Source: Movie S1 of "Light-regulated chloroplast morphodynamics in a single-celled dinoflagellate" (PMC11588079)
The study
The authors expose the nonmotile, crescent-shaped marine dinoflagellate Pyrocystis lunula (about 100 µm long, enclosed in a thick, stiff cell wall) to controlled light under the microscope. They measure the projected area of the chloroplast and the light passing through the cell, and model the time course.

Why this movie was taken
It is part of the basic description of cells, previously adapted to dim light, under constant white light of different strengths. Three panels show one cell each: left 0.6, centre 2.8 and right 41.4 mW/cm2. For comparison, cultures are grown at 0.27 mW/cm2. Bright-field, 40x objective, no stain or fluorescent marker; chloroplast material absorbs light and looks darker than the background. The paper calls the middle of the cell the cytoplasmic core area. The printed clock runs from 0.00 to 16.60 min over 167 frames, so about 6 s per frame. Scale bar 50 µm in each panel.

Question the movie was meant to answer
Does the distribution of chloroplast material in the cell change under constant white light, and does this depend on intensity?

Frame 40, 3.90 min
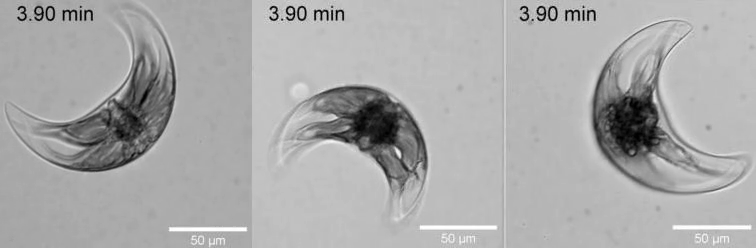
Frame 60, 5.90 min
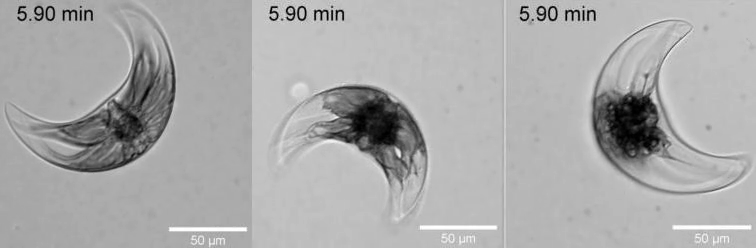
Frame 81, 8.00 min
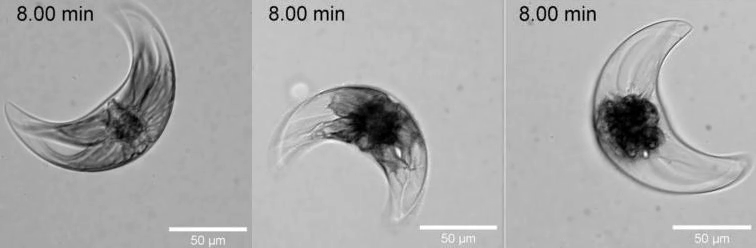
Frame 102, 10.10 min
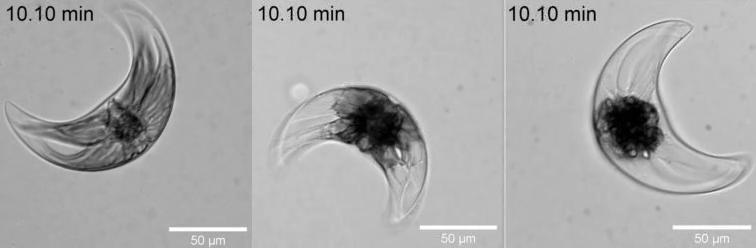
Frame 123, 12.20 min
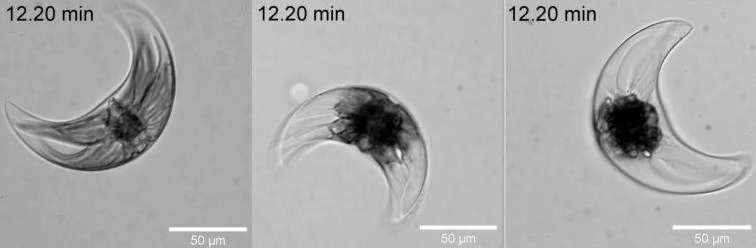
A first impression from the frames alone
Pale-centred lobes appear to be collapsed meshes of a connected chloroplast network. Frames: in the 2.8 cell, the concave-side strand acquires a blunt loop with a pale centre at about 3.3-4.2 min. The loop shortens coreward, its opening persists at 9-12 min, and it becomes a rounded pale-centred lobe at about 13-14 min, then loses definition. The 41.4 cell's open, branched stub likewise ends as a rounded marginal lobe. Inference: openings shrink and are carried inward rather than strands detaching, as in a reticulated chloroplast that folds up while keeping its connections. Such a folding mesh could compact greatly inside a fixed wall and spread again without breaking. This gives a structural origin for lobes the notes left unexplained.

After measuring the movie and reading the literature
One chloroplast gap shrinks to a lobe
In bright light one gap in the net-like chloroplast of this alga is carried toward the cell centre and shrinks to a pale lobe, as the source paper's folding-network picture predicts, but this clearly explains only 1 of 15 late pale spots in that cell.

Pyrocystis lunula draws its chloroplast to the cell centre in strong light. The first reader proposed that pale-centred lobes on the shrinking chloroplast are collapsed openings of a connected net.

As a general account of lobes, this fails. Tracked backwards from frame 140, only 1 of 15 pale spots in the 2.8 mW/cm2 cell and 1 of 23 in the 41.4 cell came from 8 um or more farther out, while 10 and 13 stay enclosed back to the first frame. The weak-light cell gives 1 of 48, so one hit is within reach of tracker error. All 5 openings in the 41.4 cell's branched stub lost their rim by frame 57. Core pale-spot counts do not rise with contraction. Most spots probably reflect structures already present, such as vesicles; their identity is inferred.

For one lobe, the idea holds. In the 2.8 cell an opening travels 19 um inward while its area falls from 17 to 4 um2, enclosed in 128 of 128 frames; an independent backward track returns to it, and a kymograph shows one unbroken band. It is not a sharp hole at the start but appears at about 2.9 min as a thin sheet clears.

Fluorescence supports the general picture of folding. In sm05 one small opening moves inward and closes, and a neighbour persists as a ring; a third opening first widens greatly before its rim gaps. The paper already makes this its main structural result: a reticulum that buckles, closes holes and compacts within a stiff wall. Fig. S2B even shows this cell's loop, without comment. What is seen here is motion and shrinkage in projection; 3D continuity, and folding as the cause of compaction, are untested in these data.

One detail sits less comfortably with the paper, which infers permanent connections. In sm04 one large arm opening is ringed for six frames and then open, ending in two prongs, with a small spot later left behind; sm07, from the same data, shows the same opening. In sm05 a rim gaps briefly. That is one clear and one brief event in three confocal movies. Overlap may explain them: in sm06 two strands that look joined are separate, while another loop stays closed. The 3D stacks could decide, by showing whether the strands are joined in depth just before the gap.

Overall: one well-traced illustration of a published mechanism, an overgeneralised account of lobes, and a modest, untested lead on whether connections always survive.

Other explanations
1) Most late pale spots are bodies or gaps already present at the start, such as vesicles, vacuoles or refractile bodies. For: 10 of 15 and 13 of 23 are enclosed back to frame 1; the body at 631,155 moves 1.3 um. Against: backtracks can drift onto neighbours in low contrast. About 80% for most spots, 10% for the tracked lobe; vesicle identity is inferred. 
2) The tracked opening is a vacuole pushed between strands. For: it appears only as the sheet clears, about frames 28-36. Against: rim and opening travel together. About 15%; it can hold together with the best explanation. 
3) Overlapping free-ended strands mimic a loop. For: seen in sm06. About 15% for the tracked opening. 
4) Focus or drift as the whole cause: about 3%; sampled drift at most 1 px.

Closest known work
PMC11588079 (source, opened) is the nearest: same cells, same mechanism, 3D evidence. Left as new: one bright-field lobe traced to its opening (1 of 15 late spots in 1 cell), which adds little, and apparent loop opening in its movies, not discussed in the text read. PMC7084563 (opened at keyword passages): review of P. lunula bioluminescence, mentions daily scintillon and chloroplast relocation and cites Swift and Taylor 1967 and Heimann 2009; the passages say nothing on meshes or lobes. The P. noctiluca reticulated-cytoplasm paper was not returned by searches, so not opened. Searches 20-22, 28-29 and 31-32 listed no other Pyrocystis chloroplast-network paper.

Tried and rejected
Lobes in general as collapsed meshes: rejected by counts (1 of 15, 1 of 23). 41.4 stub to lobe: 0 of 5. A first run of that count returned no output and was rerun with a faster version. sm03 as bright-field repeat: core too dark. Euler number of the sm04 projection: moves toward zero, cannot separate closure from overlap. Low-contrast backtracks that drift several um were not used as motion measurements.

